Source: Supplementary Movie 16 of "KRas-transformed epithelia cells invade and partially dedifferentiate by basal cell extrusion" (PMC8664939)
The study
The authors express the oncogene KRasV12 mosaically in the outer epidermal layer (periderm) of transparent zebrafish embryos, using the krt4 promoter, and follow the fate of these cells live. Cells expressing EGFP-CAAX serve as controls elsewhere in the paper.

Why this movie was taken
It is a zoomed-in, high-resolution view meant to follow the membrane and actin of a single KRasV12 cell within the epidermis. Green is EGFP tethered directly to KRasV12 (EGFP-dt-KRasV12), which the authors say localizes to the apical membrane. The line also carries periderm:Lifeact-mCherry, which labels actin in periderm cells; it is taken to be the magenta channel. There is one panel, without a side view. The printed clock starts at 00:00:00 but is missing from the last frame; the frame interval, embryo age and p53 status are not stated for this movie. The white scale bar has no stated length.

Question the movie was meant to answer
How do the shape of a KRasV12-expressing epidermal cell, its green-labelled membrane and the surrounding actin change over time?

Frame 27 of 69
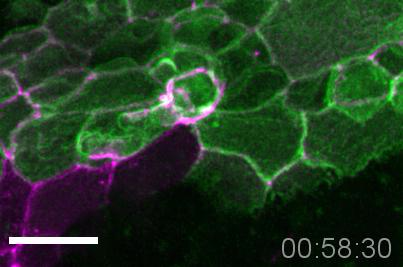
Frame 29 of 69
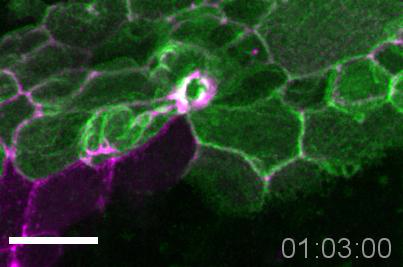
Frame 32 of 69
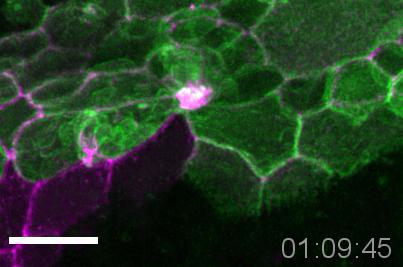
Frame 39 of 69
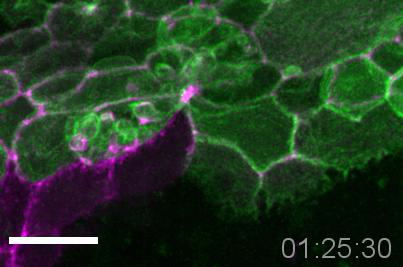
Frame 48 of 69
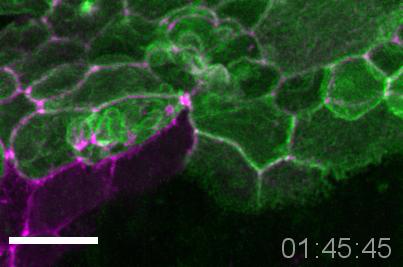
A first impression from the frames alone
The 'blebbing neighbour' may be a displaced, blebbing body lying above or below that cell. Seen: the loops start as the central ring forms. By about frames 28 to 29 an actin- and KRasV12-positive tongue runs from the ring toward them. For over an hour the nearer cell's outline does not constrict, the loops later cross its junction with the farther cell, and that junction reappears along its old course once they clear. Inference: cell material squeezed out of the ring and blebbing at another depth would explain the timing, the link and the undisturbed junctions without needing the neighbour to bleb. Against it: the first loops appear at the end far from the ring and mostly respect the cell's outline, and a second mass beside the plug also competes as the expelled body. My notes assumed the loops belonged to the neighbour.

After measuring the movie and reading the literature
Blebs likely from the squeezed-out cell, not neighbour
In one filmed event, as an actin ring squeezes a KRas-mutant skin cell out of the fish epidermis, bubbling green-labelled material that seems to lie inside an intact neighbour most likely comes from the squeezed-out cell and lies at another depth, although depth could not be tested.

Depth, the test this claim most needs, cannot be run: Movie 16 is a single projection with no nuclear or death label. What follows is one event.

Loops of green membrane fill the outline of an elongated KRasV12 cell as the cell beside it is closed off by an actin ring. The neighbour seems to bleb. The first reader suspected a displaced body at another depth, and on origin the pixels favour that.

Nothing unusual is present along the elongated cells up to frame 23. Green membrane then spreads from the ring, reaching 12 um at frame 24, 21 at 25, 33 at 27 and 38 at 30, while comparison KRas cells barely change. The reader's doubt that loops begin at the far end does not hold: at frame 25 the first loop sits against the closing cell, and a tongue joins ring and loops at 26-29. The junction between nearer and farther cells, masked for a time, returns near its old place. Material crosses it from about frame 30, and a green vesicle finally lies over a GFP-negative cell, where green rises from about 20 to 60-66. A neighbour's own blebs should not do this.

Some measurements do not help. The spread is not steady, the actin centroid jumps, and until about frame 50 the loops largely keep to the neighbour's outline. A second mass forms across the plug. So one intact migrating cell is not shown. Fragments pushed or engulfed by epithelium, known in zebrafish and described for Movie 7, may explain the later frames as well.

All 4 other extrusion movies opened show labelled material leaving the plug and lying over neighbours, clearly in 2, but none resolves such loops. The non-extruding control shows none in 8 of 35 frames, which is a weak test.

The paper has the core: its legend credits blebs to the constricting, extruding event, and its text says such cells bleb and are released underneath. Fig. 4g shows the loops without marking them. Reviewers asked where the cell lies among the debris. What is added is only the mapping of the loops over one neighbour and then across junctions.

A residual question is whether displaced material keeps its green. Loops stay green while the plug fades, and green fades later in Movie 18; but at closure the plug is the greener part, and the Movie 3 body is dim. This remains a lead, not a result.

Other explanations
1) The neighbour itself blebs: about 7%. For: loops mostly inside its outline f27-50. Against: continuity with the ring, junction kept, spread across junctions and over GFP-negative cells.
2) The extruded cell fragments, pieces being dispersed or engulfed by periderm or basal cells: about 45% for the later frames (overlaps with the best explanation on origin, differs on fate and, if engulfed, on depth). For: two masses, separate vesicles, Movie 7 legend describes death, fragmentation and engulfment, several pieces in Movies 17-18, epithelial arms push apoptotic targets. Engulfment would explain containment. Against: actin-rich dynamic blebbing for over an hour. Untested.
3) Shed apical membrane lying above the epidermis: about 8%. For: the paper says the green apex is pinched off, and the plug is initially the greener part. Against: plug is a separate compact structure that fades while loops persist, confined and not washed away. Depth untested.
4) Macrophage carrying debris: about 3%; none labelled, does not explain the tongue at closure.
5) Drift, focus or display: about 1%; comparison cells do not show it.

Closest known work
Nearest: PMC8664939 (source, opened). Same event; blebbing and release below the epidermis are reported. Left as new: only the mapping of the loops over one neighbour, then across junctions, in 1 event.
PMC6224566 (opened at passages): vSrc cells in zebrafish EVL split by a ring, releasing basal parts from a third of the cell to small vesicles; different oncogene and stage, apical part larger.
PMC13522565 (opened at passages): epithelial arms push apoptotic targets and phagocytic cups engulf them without loss of tissue cohesion; a possible mechanism for scatter, in early embryos.
PMC9618776 (opened at passages): same group, later fate after BCE; no bleb position found in the passages read.
PMC6400930 and PMC4337653 (abstract openings only): engulfment of apoptotic bodies in epidermis; basal shift of extrusion.

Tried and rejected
Ring-hole area: holes measured only at f27 and f29, otherwise broken. Actin centroid: jumps, so no migration track or speed is claimed. Masks and right-hand box on the GFP-negative cell: contaminated by drift and a junction; only the left box is used for numbers. Plug versus loop green: plug mask shrinks with its actin and intensities are projected and scaled; indicative only. Movies 17 and 18 peak tracking: red saturated, object identity uncertain, box edges picked before extrusion. First reader's point that loops start far from the ring: rejected. Claim of one intact cell migrating: dropped.

